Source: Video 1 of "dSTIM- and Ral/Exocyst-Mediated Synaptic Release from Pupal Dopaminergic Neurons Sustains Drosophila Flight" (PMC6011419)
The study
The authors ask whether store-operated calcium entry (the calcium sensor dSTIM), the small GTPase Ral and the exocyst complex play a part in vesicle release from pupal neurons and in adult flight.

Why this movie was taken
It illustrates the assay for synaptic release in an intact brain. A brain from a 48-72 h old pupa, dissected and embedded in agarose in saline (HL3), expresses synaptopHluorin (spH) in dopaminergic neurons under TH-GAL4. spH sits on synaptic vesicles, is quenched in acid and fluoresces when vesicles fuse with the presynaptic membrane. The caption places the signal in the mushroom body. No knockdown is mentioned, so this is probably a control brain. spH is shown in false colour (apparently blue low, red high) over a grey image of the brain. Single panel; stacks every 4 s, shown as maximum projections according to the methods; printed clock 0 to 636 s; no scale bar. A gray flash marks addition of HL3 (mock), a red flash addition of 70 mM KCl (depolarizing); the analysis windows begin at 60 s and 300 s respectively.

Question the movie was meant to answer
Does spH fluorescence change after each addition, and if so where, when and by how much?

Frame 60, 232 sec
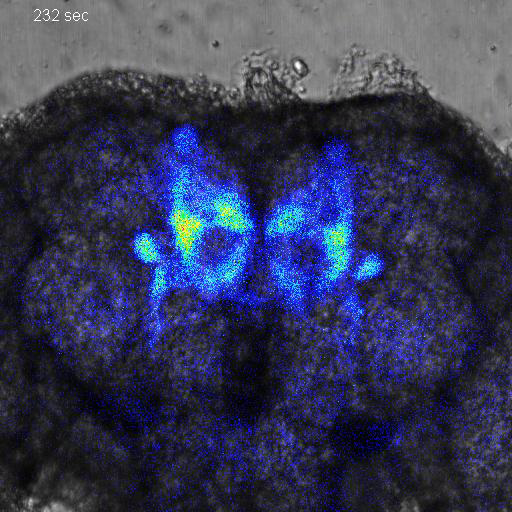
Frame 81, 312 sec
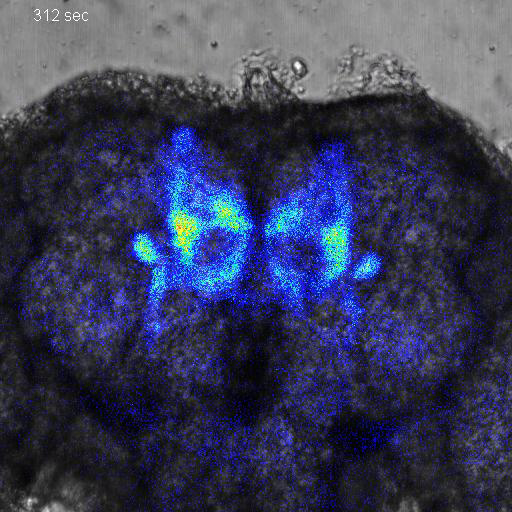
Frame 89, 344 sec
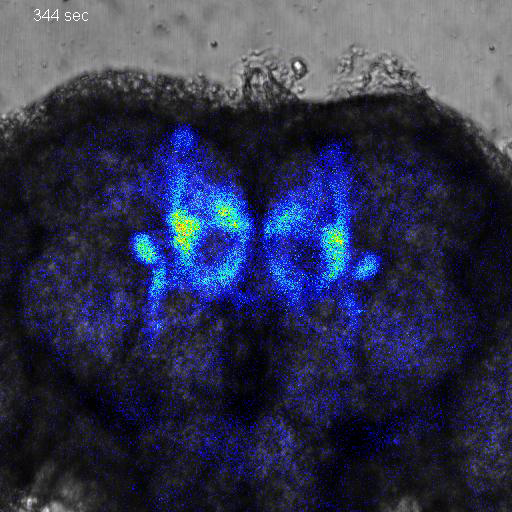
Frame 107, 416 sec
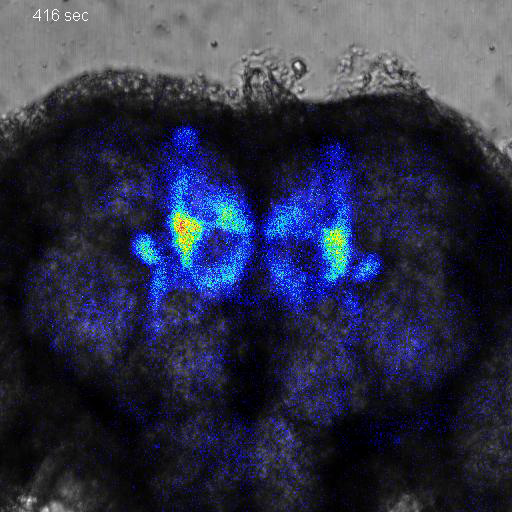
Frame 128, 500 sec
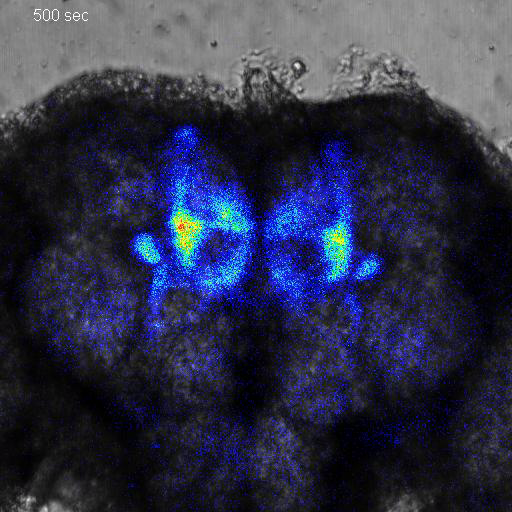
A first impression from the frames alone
Terminal fields part after KCl: the lateral wedge-shaped fields keep spH on their surface while their neighbours fall below rest. Seen: all fields are near rest at 344 s. By 360-376 s the lateral wedges of both hemispheres are clearly hotter, and at 412-416 s they remain hotter than at 312 s, while the dorsomedial arcs and vertical lobes are dimmer than at 312 s. The hemispheres differ in baseline yet show the same split, so the pattern probably follows anatomy. Known: spH level reflects fusion minus retrieval and reacidification. Inference: the dopaminergic neurons supplying this compartment may have a larger releasable pool, more calcium entry or slower endocytosis than those supplying neighbouring compartments. A whole-brain average would blend a retained gain with a loss and understate the release. A focal shift toward the wedges is the main rival.

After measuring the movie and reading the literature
One dopamine field outlasts its neighbours after potassium
In one fly pupal brain flooded with potassium, a wedge-shaped dopamine-nerve field on each side brightened strongly and stayed brighter than its neighbours, which flashed only slightly and then sank below their starting level while the tissue around them also dimmed.

Untested first: there is one brain, no second movie, and no red marker, blocked-release or NaCl control for spH. Cause is therefore open; what follows is mainly description.

In this pupal brain the dopamine fields do not answer potassium alike. After inverting the false colour and correcting drift I followed eleven. All 11 dip 7-11% below baseline by 332-348 s, then rise with half-rise at 360-364 s: 36-40% from the dip in the two wedges at the base of the vertical lobes, 7-19% in the other nine. At 400-430 s 2 of 2 wedges are above baseline (+9, +4%) and 9 of 9 others are 12-28% below. The wedge-to-neighbour ratio gains 34% and 28%, against at most about 2% in earlier windows. The advantage lasts to the end, although the right wedge drops below its own baseline from 500 s.

The split is not a display effect: equally bright pixels part by sign according to place, raw red agrees, and simulated dimming does not produce it. Wedge width is steady while summed light rises 22-24%, though slight softening is measurable. Transmitted light falls about as much beside the wedges as beside the dorsomedial arcs.

Some measurements go against a pure release reading. Neuropil with little spH also shows a small bump, just before the fields, and then falls about 36%. Transmission over dorsal brain falls from 37 to 21 with steady light outside. Zones beside the wedges share part of the brief gain, and the dimmest left wedge pixels fall. A shared optical or pH loss, with a wedge gain on top, fits best. Greater net fusion in the wedge is inferred; pool size, calcium and slow retrieval cannot be told apart, and reporter retrieval can itself lower pHluorin signal.

The source paper boxes the left wedge in what appears to be this brain but compares no fields; ROIs are pooled. My evoked area is +16 and +2 in the wedges, -36 to -66 elsewhere, within or near the published control spread of about -55 to +85. The nine neighbours resemble the knockdown means in their early dip, bump and fall. That suggests ROI choice matters, and does not show that it affected the result.

Dopaminergic types are known to differ. A KCl-evoked spH contrast between neighbouring pupal fields was not found in ten searches. Measuring each field separately in the existing control and knockdown stacks would test it.

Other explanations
1. Focus or z drift, about 10%. For: tissue moved about 1-2 px after KCl; normalised gradient in the wedges fell 5% at 364-380 s, and 7% in wedge R later, in lateral patch R also 7% later; raw slices unavailable. Against: stacks are z-projected; wedge width is steady (sx 7.36 to 7.48 L, 6.66 to 6.74 R) while summed signal rises 22-24%; both sides agree. 
2. Display or decoding, about 3%. Simulated grey loss alone gave -1.7 to +0.8%; a uniform 15% loss decoded as -13 to -18.5% and a uniform 20% gain as +15 to +23%: errors of up to 5 points, no sign split. Lookup-table linearity is assumed. 
3. Local pH, swelling or scattering rather than fusion, about 25%. For: tissue optics clearly change, and background shares bump and fall. Against: grey loss beside wedges and dorsomedial arcs is alike. A pH difference is not tested. 
4. Retrieval below rest in the neighbours. pHluorin reporters can fall after stimulation, so not excluded; the shared background fall makes it unnecessary. 
5. Bleaching. Before KCl the spH fields lose 1-6.5% by 276-300 s, too slow for the step at 380-400 s; background lost 9-13.5%. Rejected as main cause. 
6. Uneven KCl arrival. All 11 fields half-rise at 360-364 s. Unlikely.

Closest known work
Nearest: PMC6011419 (source, opened): same assay, apparently same brain, wedge rise shown. Left as new: the numerical comparison with the 9 other fields, opposite in sign by 400-430 s. 
PMC7647402 (opened): KCl- and carbachol-evoked responses in PPL1-gamma2alpha'1 neurons, some with high basal activity; one compartment, no spH contrast. 
PMC5262376 (opened): spH in TH neurons of isolated adult brains; AFV stimulation gave no rise in the vertical lobes; different stimulus, one region. 
PMC7873103 (opened): review; slow spontaneous activity in some dopaminergic neurons, including PPL1-gamma1pedc and gamma2alpha'1. Differences between types are thus known; KCl-evoked release is not compared in the passages read. 
PMC4273437 (opened): anatomy; each dopaminergic type serves one or two compartments, PPL1-gamma1pedc the gamma1 and distal peduncle core. 
PMC8956283 (opened): compartment-specific release plasticity, in Kenyon cells. 
PMC4881416 (opened): VAMP4-pHluorin rises or falls after stimulation, terminal by terminal, in cultured neurons.

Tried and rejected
Whole-frame colour means mix grey and spH. Grey-drop frames 16 and 77 as a decoding control were single, noisy frames; they lowered wedge values (-2.9, -8.3% in frame 16), against the finding. Simulated dimming, brightness matching, width and sum, sliding null, local grey loss and position did not reproduce the split. Uniform bleaching and uneven KCl arrival were rejected as main causes. Ten literature searches were used.

